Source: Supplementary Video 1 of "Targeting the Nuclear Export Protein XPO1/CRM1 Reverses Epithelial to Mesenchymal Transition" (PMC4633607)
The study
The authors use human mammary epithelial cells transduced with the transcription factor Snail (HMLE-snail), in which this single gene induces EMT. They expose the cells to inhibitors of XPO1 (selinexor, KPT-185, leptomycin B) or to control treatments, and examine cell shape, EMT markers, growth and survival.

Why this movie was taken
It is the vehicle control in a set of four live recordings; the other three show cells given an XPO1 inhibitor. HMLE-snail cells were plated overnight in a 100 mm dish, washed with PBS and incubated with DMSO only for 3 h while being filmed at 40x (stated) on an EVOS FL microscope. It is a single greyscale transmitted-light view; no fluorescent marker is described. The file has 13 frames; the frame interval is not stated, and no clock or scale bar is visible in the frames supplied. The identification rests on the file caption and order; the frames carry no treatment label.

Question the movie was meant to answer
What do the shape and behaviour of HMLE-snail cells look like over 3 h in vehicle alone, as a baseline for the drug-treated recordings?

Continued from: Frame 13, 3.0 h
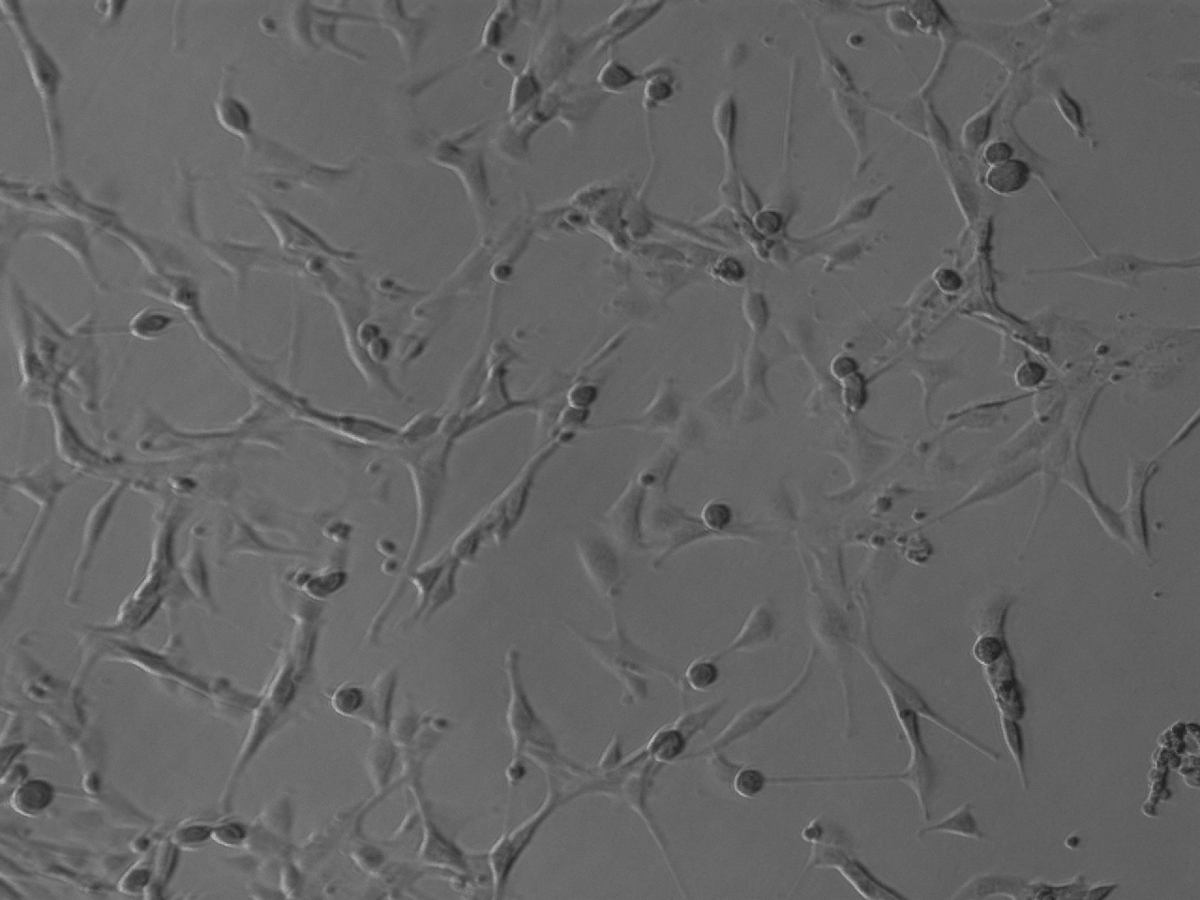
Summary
Snail-driven mammary cells keep a mesenchymal organisation throughout: spindle and stellate cells join end to end in cords around bare substrate, with no epithelial islands. Adhesion and actomyosin tension probably stay balanced enough to preserve the cords, the gaps and a long straight tether from 0.0 to 3.0 h. Single cells remodel within that frame. A lamella near the right narrows by 0.2 h, and a broad cell at the bottom edge loses its whole lamella by 1.0 h. A spindle cell in the centre plumps by 0.5 h and is spherical by 1.5 h, and an upper-middle cell rounds by 1.5 h, then becomes angular again by 2.5 h. At the cord junction, one round body splits by 0.5 h into two, each about 0.8 of its diameter, as volume halving predicts, but they do not spread. At the top, one round cell becomes two blebbing bodies by 0.2 h; the blebs are gone by 1.0 h and both bodies respread by 2.0 h. Both are probably divisions; neither is proven without a chromatin marker. From 1.5 to 3.0 h most changes are small retractions, while a fragment cluster pales by 3.0 h, consistent with dying material breaking down. Times assume 13 evenly spaced frames across 3 h. The companion drug recordings have 19 frames for the same stated 3 h, so at an equal interval this one would cover about 2 h.

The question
The movie answers this partly. As a baseline, the population stays elongated and loosely connected, with local retraction, rounding, some respreading, probable division and limited death; comparing 0.0, 0.5, 1.5 and 3.0 h shows this. There is no collective rounding, wholesale detachment or visible return to an epithelial sheet. Directed migration is not evident, though early dish drift obscures small displacements. Several cells were already round at 0.0 h, so round cells alone should not be counted as a drug effect. Nothing here reports XPO1 activity or EMT markers, one field gives no measure of variation, and the vehicle identity rests on the caption and file order.

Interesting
First, frame-to-frame change is greatest at the start and declines, most steeply before about 1.0 h. The cells may be recovering from washing and medium change, or slowing through cooling or pH drift; the control would then not be at steady state. The selinexor and leptomycin B recordings also change fastest early, so an early burst alone is not a drug signature. Confidence is moderate, since frame spacing is unknown and drift and fading contrast contribute. Tracking cell outlines with logged temperature, CO2 and frame times would test it.

Second, the central cell stays spherical from 1.5 to 3.0 h without cleaving, and the junction pair stays rounded from 0.5 h, whereas the top pair respreads. Mitotic delay, failed respreading or early death could explain the persistent round cells. Confidence is high for the persistence, low for the cause. Live chromatin and caspase-3/7 reporters would separate these.

Third, the long tether stays straight while its round cell remains unspread. It may be a tension-bearing retraction fibre or a cell-cell bridge. Confidence is moderate for tension, low for identity. Laser cutting would test recoil; membrane, actin and tubulin labels would show its structure.

